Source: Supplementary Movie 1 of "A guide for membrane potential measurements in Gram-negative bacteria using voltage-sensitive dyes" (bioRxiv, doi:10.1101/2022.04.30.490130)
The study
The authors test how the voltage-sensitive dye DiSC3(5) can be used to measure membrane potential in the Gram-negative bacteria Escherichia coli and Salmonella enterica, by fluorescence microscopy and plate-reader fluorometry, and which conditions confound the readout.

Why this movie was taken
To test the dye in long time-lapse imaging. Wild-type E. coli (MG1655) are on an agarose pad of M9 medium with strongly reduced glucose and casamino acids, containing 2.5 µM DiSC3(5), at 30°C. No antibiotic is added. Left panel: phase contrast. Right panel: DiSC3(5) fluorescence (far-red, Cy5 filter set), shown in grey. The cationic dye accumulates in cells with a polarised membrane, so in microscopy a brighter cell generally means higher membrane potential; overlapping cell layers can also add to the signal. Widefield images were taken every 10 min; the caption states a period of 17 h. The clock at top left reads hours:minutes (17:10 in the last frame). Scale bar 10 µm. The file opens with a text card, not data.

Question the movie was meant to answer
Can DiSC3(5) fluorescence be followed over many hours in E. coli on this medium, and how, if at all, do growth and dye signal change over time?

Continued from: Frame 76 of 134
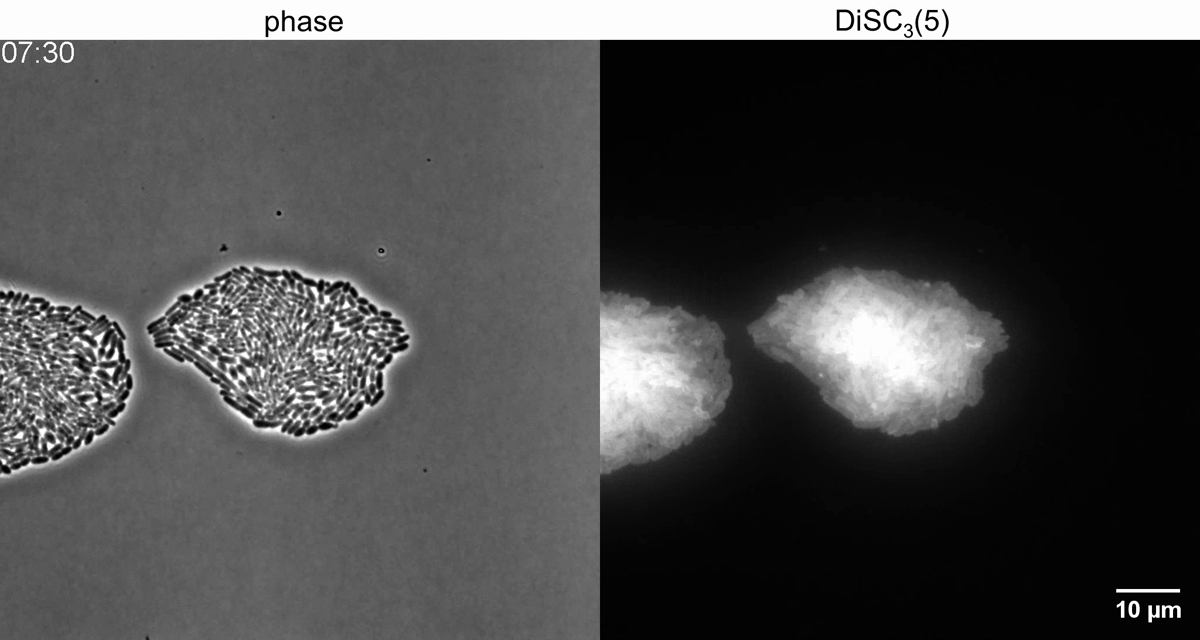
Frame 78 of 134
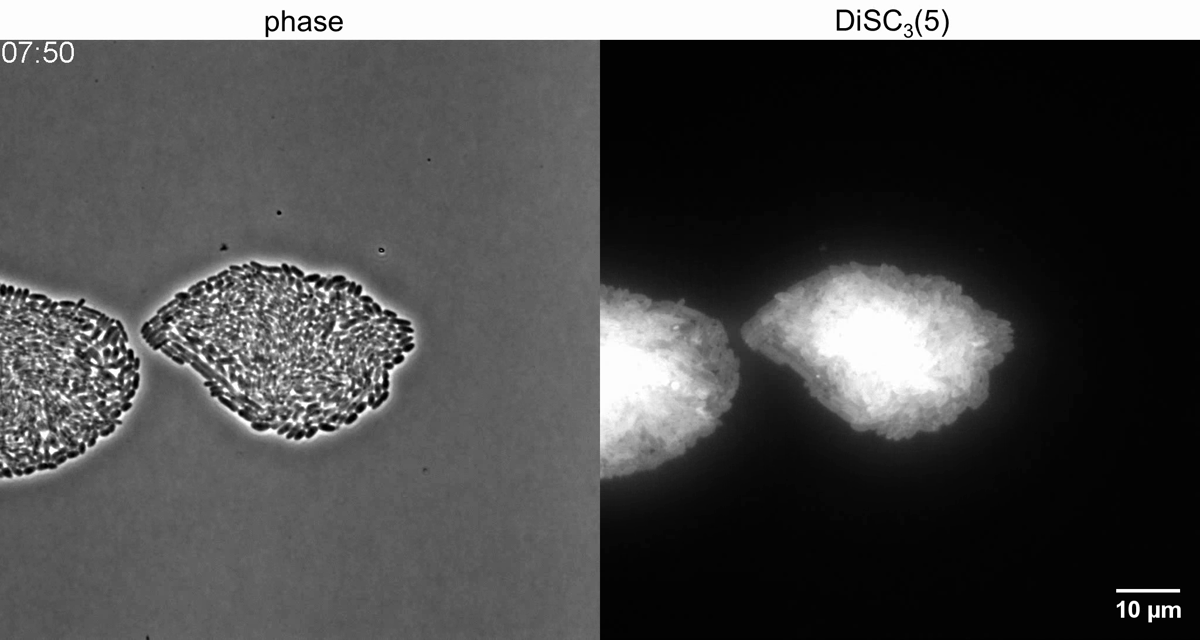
Both colonies are still growing, but more of the new biomass now seems to go into height than into spread. The central colony's footprint rises only about 1.1-fold in 20 min, a slower rate than before, while its saturated DiSC3(5) core broadens at each step and its interior rods blur into a fine grain in phase contrast, as expected from deeper stacking. Falling carbon could also contribute, and footprint cannot separate the two.

The colonies do not yet touch. The gap between their nearest cells narrows from about 4 to 2.5 µm, roughly half the earlier closing rate, but the tip facing the rival and the far end each advance only about 1 µm. That argues against competition confined to the gap.

Small dark patches among the edge colony's front cells are probably gaps between misaligned rods, though poorly stained cells cannot be excluded. The surrounding rim stays stained, with no general depolarisation.

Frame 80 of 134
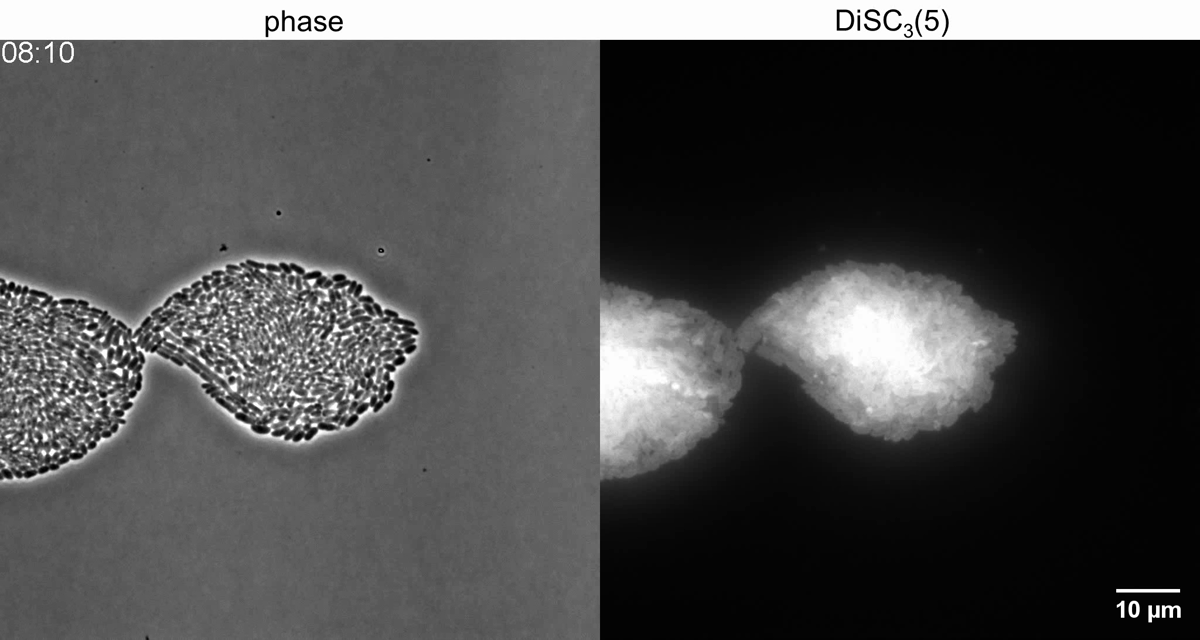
The colonies seem to be leaving rapid growth, and their DiSC3(5) signal starts to fall at about the same time. The central colony's footprint rises only about 3 to 5% in 20 min. The saturated core, which had been broadening, changes little by 08:00 and then shrinks clearly by 08:10 in both colonies. The rims also look slightly dimmer, so lost overlap alone is a poor explanation, and cells cannot be flattening out much when the outline hardly expands. The slowing I attributed mainly to upward growth at 07:50 was therefore probably early nutrient limitation.

As carbon runs short, respiration may fall and lower the potential, releasing dye. Reduced outer-membrane permeability, stronger efflux, dye depletion or a focus shift could also dim the signal, so depolarisation is not proven. Cells remain stained and show no widespread lysis.

The tip rods meanwhile bridge the last gap, and the colonies touch.

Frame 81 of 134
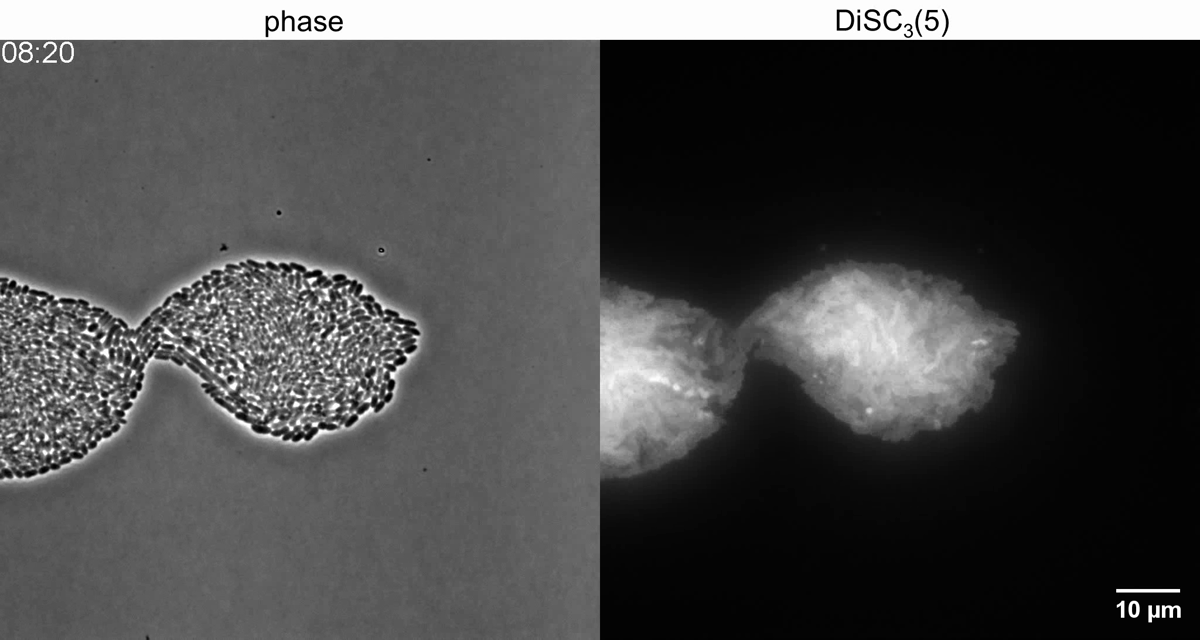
Both colonies are losing DiSC3(5) quickly while growth has almost stopped, which supports a colony-wide shift out of rapid growth. In 10 min the central colony's saturated core disappears and its rim also dims, yet its outline barely moves. Dilution by growth is therefore far too slow to explain the drop, and the still-sharp rods argue against the focus shift I allowed at 08:10. Both colonies dim together, suggesting a shared cue, probably exhaustion of the same carbon pool. Weaker respiration could lower the potential and release dye, but reduced entry through the outer membrane or stronger efflux would look the same.

The loss is uneven: individual rods and streaks stay bright in the interior, including a short chain in the edge colony. These may be overlapping cells or cells that retain more dye. Rim rods remain intact and phase-dark, so mass lysis is unlikely.

At the contact point, cells have packed into a wider, continuous bridge, so some local growth or rearrangement persists.

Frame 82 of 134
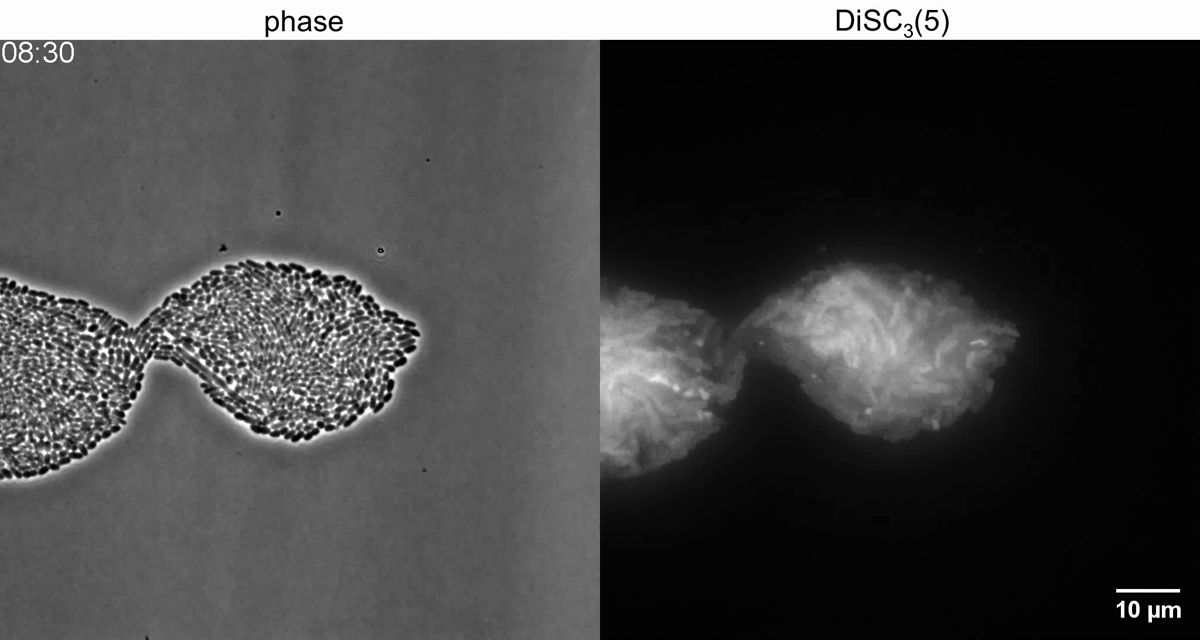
Both colonies keep losing DiSC3(5) while expansion is essentially at a standstill: the outline and most rim rods hold their positions over these 10 min, yet the rims lose about another fifth of their signal, and interiors and bridge dim too. Some rods still divide in place, so the rim holds slightly more and shorter cells, but that adds little biomass. Without much new biomass to share the dye, depletion of the pool by growing cells, which I raised at 08:10, becomes a weaker explanation. The cells are more likely releasing dye or admitting less of it. A falling potential as carbon runs out fits, but so would a tighter outer membrane or stronger efflux, which this movie cannot separate.

Individual rods now stand out as streaks against dimmer neighbours. Cells may be losing dye at different rates, although overlapping rods would also show more clearly as the diffuse glow fades. The edge colony's short chain stays bright while its surroundings dim, which favours some cells retaining dye over simple stacking. Rim and bridge rods remain phase-dark and intact, so lysis does not explain the loss.

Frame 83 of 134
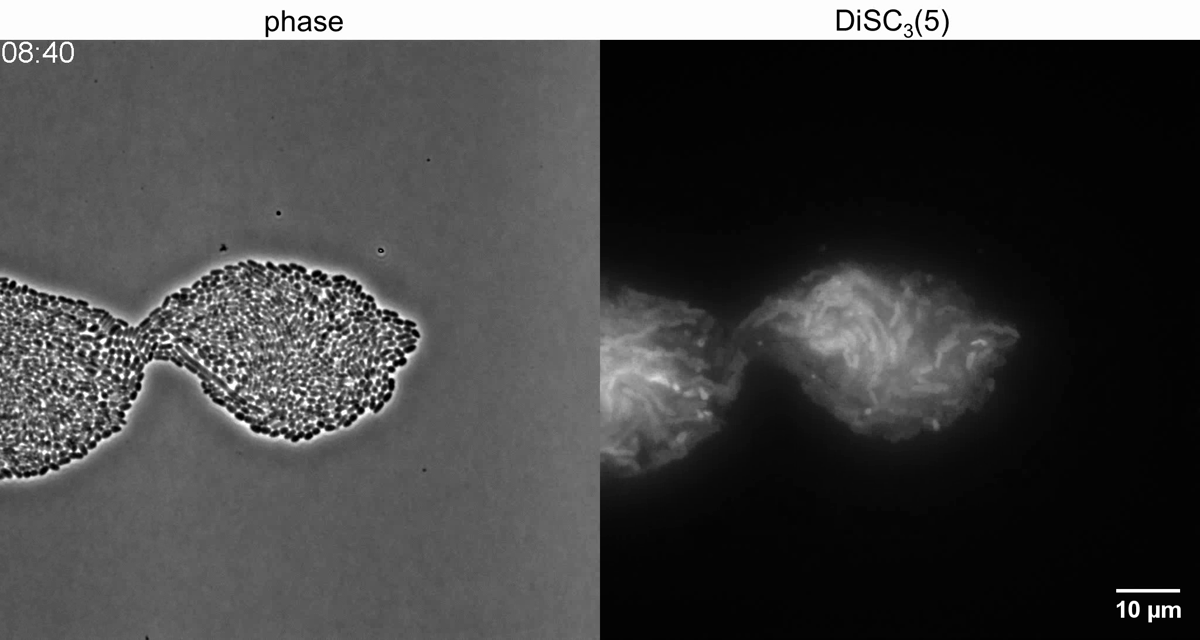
The colonies no longer expand, but their rods keep dividing, so existing cells are being cut into shorter ones while the outline holds. In the rims, rods that were single at 08:30 now show as two rounder cells. Entering stationary phase, *E. coli* is known to finish divisions without regrowing (PMC4717247), so this supports carbon shortage independently of the dye.

The rims lose about another fifth of their DiSC3(5) in these 10 min, much as in the two preceding steps, so the release has not yet eased. Cells do not lose dye in step: neighbouring rods diverge more clearly. Rods in the bridge look largely single-layered in phase contrast, yet a curved row along one side keeps more dye than the cells beside it. Near the edge colony's margin, a dim pocket deepens although rods still fill it, so it is not a gap. Both favour real cell-to-cell differences over stacking alone.

The retaining rods often lie in rows, so they may be sisters sharing an energy state, outer-membrane permeability or efflux capacity; local access to carbon or oxygen is another possibility. Rods stay intact and most remain above background, so complete, uniform depolarisation is unlikely.

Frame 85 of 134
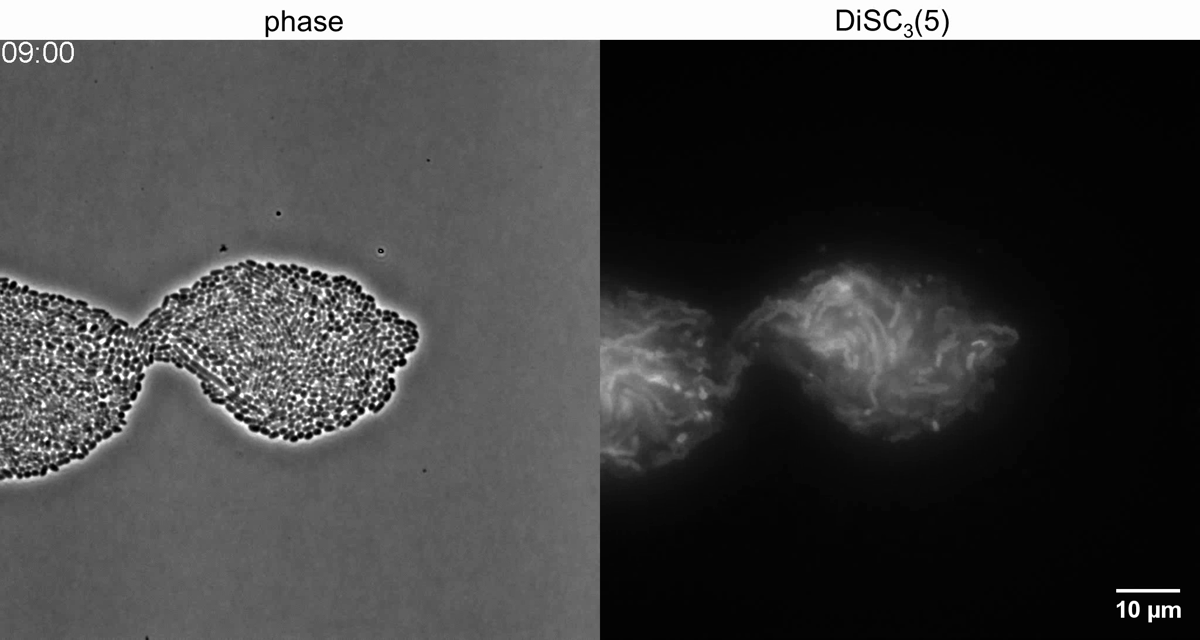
The colonies have stopped expanding and now lose DiSC3(5) about half as fast as before, with the loss sorting cells into retaining and dim groups. Over these 20 min the rims lose less than a fifth of their signal. Along the central colony's flank beside the bridge, intact rods show only a faint, featureless signal, so dye can leave cells that still look whole. The curved row in the bridge fades too, yet remains brighter than its neighbours, as do winding rows elsewhere. Retention therefore probably reflects slower loss rather than a fixed stained state, perhaps shared by related cells.

The burst of division without regrowth is tailing off: compared with 08:10, the rim holds about a fifth more cells and they are about a quarter shorter, many of them nearly round. That supports entry into stationary phase, and shows that the division machinery kept working while the dye signal collapsed. A long rod of roughly 10 µm on the flank shows no constriction, so not every cell takes part.

The dye loss fits falling potential, but lower outer-membrane permeability or stronger efflux remains equally possible.

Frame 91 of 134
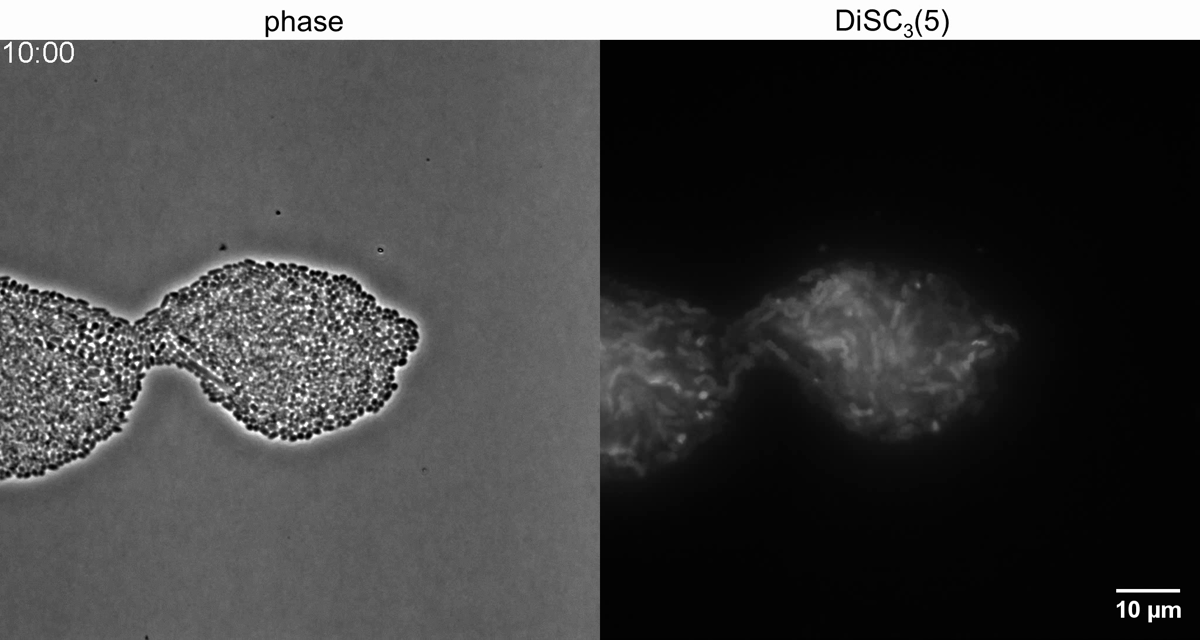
The colonies are now in a non-growing state and lose DiSC3(5) only slowly. Over this hour the outline barely moves, while the diffuse interior glow and the brightest patch in the central colony's upper interior fade gradually, far more gently than around 08:20. Much of the readily released dye has probably already gone.

The loss is not one-way in every cell. At the bridge end of the central colony's flank, a short row a few micrometres long becomes visible from about 09:30 and is clearly brighter than its surroundings by 10:00. Its signal rises by roughly a fifth from about 09:10 while cells beside it lose about a quarter, so fading surroundings alone do not reveal it. Those cells have probably taken dye up again, so at least some dim rods were not dead or permanently depolarised. A partial recovery of potential, perhaps on carbon released by neighbours, would fit, as would altered outer-membrane permeability or efflux; a small tilt or focus change is also possible. Meanwhile the bridge's curved row keeps fading, so neighbouring lineages follow different courses. Rim rods stay phase-dark, giving no sign of mass lysis.

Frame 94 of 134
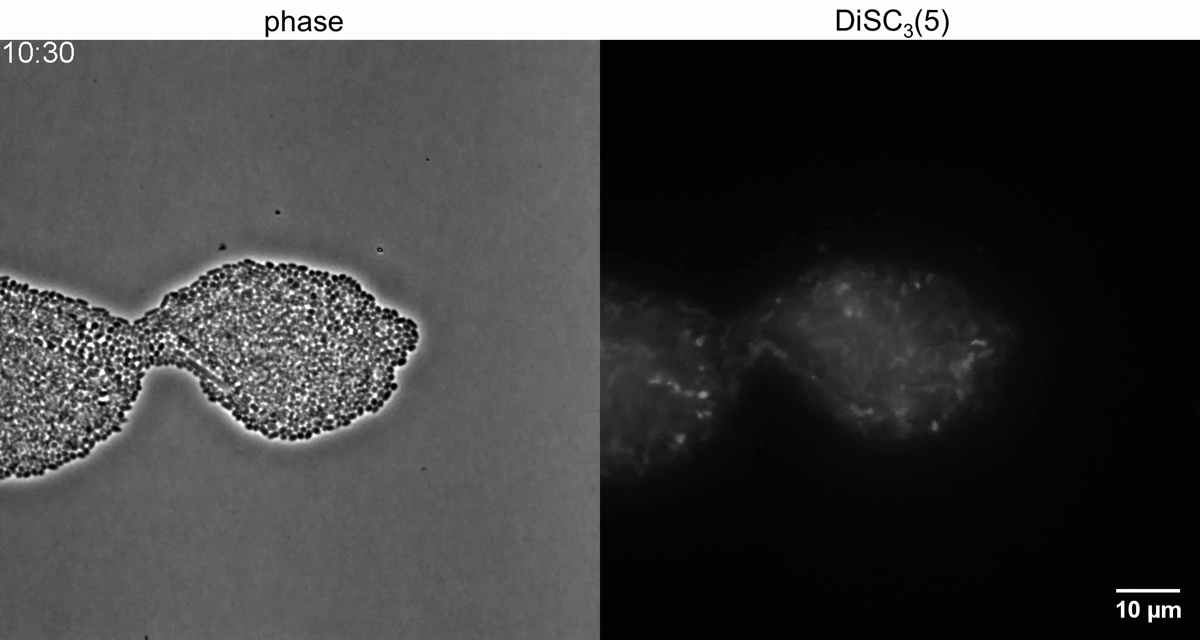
The colonies enter a second, faster wave of DiSC3(5) loss, so the slow decline I described at 10:00 was a pause and not the tail of the process. The loss is steepest until 10:20 and is easing by 10:30, though it has not stopped. The winding rows in both interiors fade into a faint, more even glow, and the bridge's curved row nearly vanishes. Many retaining cells therefore seem to have been delayed in losing dye. One possibility is that they were still respiring on a secondary substrate, such as excreted acetate, until it ran out; altered outer-membrane permeability or efflux could also act.

The row along the central colony's flank dims too, so its recovery was at best temporary. A few compact spots and the edge colony's short chain hold their signal, which argues against a lamp or focus change. Those cells may be more polarised, or hold dye bound independently of voltage. Outlines and phase-dark rim rods are unchanged, so neither growth nor mass lysis explains the loss.

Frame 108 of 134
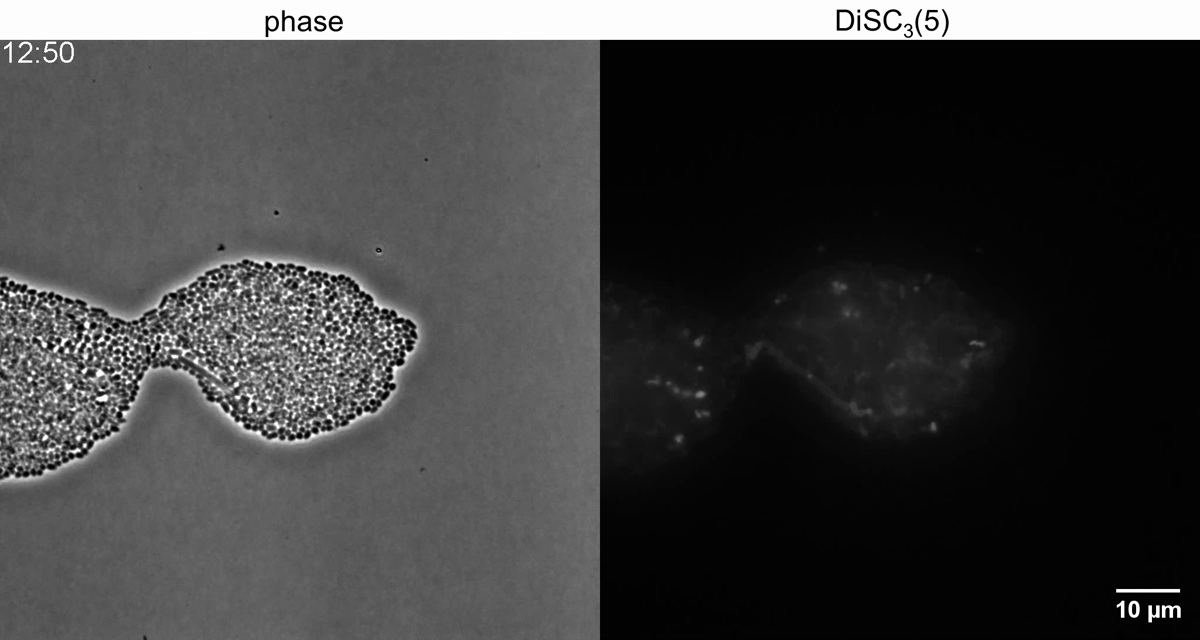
The starved colonies settle toward a low, nearly steady DiSC3(5) level. The diffuse interior glow and most remaining winding rows fade until about 11:40, then change only slightly, while the outline and phase-dark rim rods stay put. This levelling fits a non-growing population with little respiration, but without a depolarised reference it cannot show whether some potential remains, or whether the outer membrane and efflux keep dye out.

Not all cells follow. On the central colony's flank, the short row that had re-brightened fades again by about 11:20. Along the same flank a continuous band stands out by about 11:40, and much of it coincides with a single undivided rod about 11 µm long. Its own signal has dropped only about a tenth while its neighbours dimmed by about a third, so it emerges because it retains dye, not because it takes more up. It lies at a thin margin, so stacking is an unlikely cause; a filament that failed to divide may keep more potential, or differ in permeability or efflux.

The edge colony's compact spots hold nearly constant signal for over two hours. Such stability hints at dye bound to damaged cells or trapped locally, although persistently polarised cells remain possible.

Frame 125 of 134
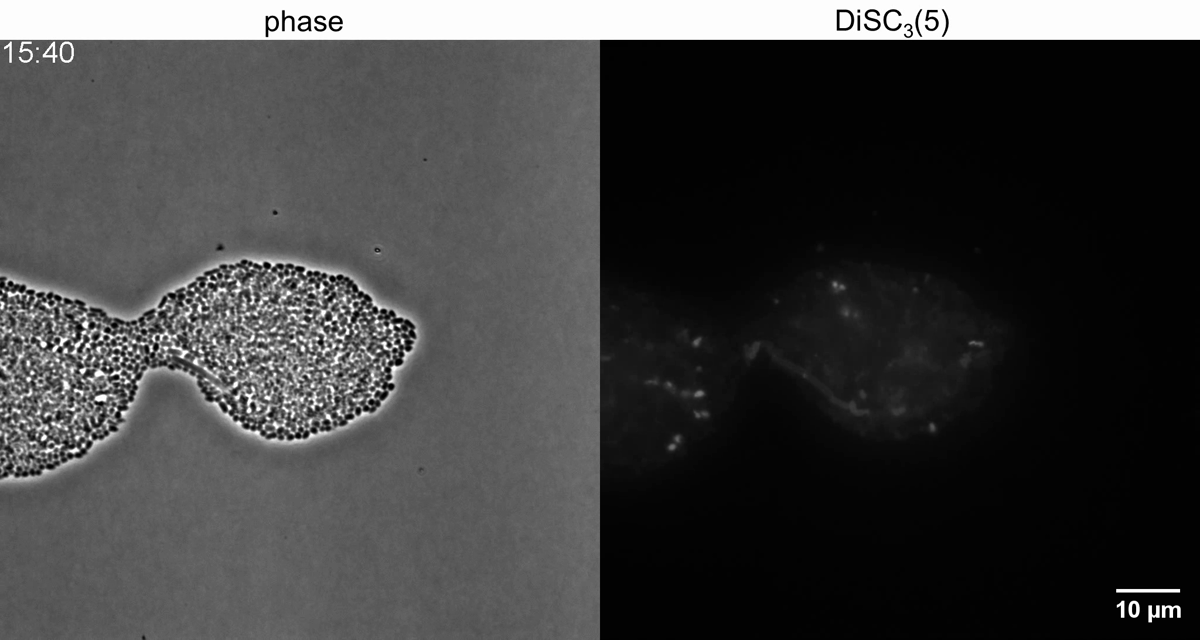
The colonies have reached a stable starved state: over nearly three hours the outline holds and rim rods stay short and phase-dark, with no sign of regrowth or mass lysis. The diffuse DiSC3(5) glow declines only slightly, so most cells probably sit near a new balance between dye entry and loss. Whether that leaves a small membrane potential remains unknown.

Individual cells can still change. In the edge colony's lower part, a second compact spot begins to brighten beside an existing one from about 13:30 and is still climbing at 15:40, when it has more than tripled and outshines its neighbour. A rod in the central colony brightens more modestly and levels off by about 14:00. Uptake without growth could mean renewed polarisation, but a damaged outer membrane exposing more binding sites would fit at least as well. A few spots in the edge colony's chain fade meanwhile, and the others barely change.

The flank band keeps a nearly constant signal along the long, undivided rod, so this cell has settled at a different balance from its divided neighbours.

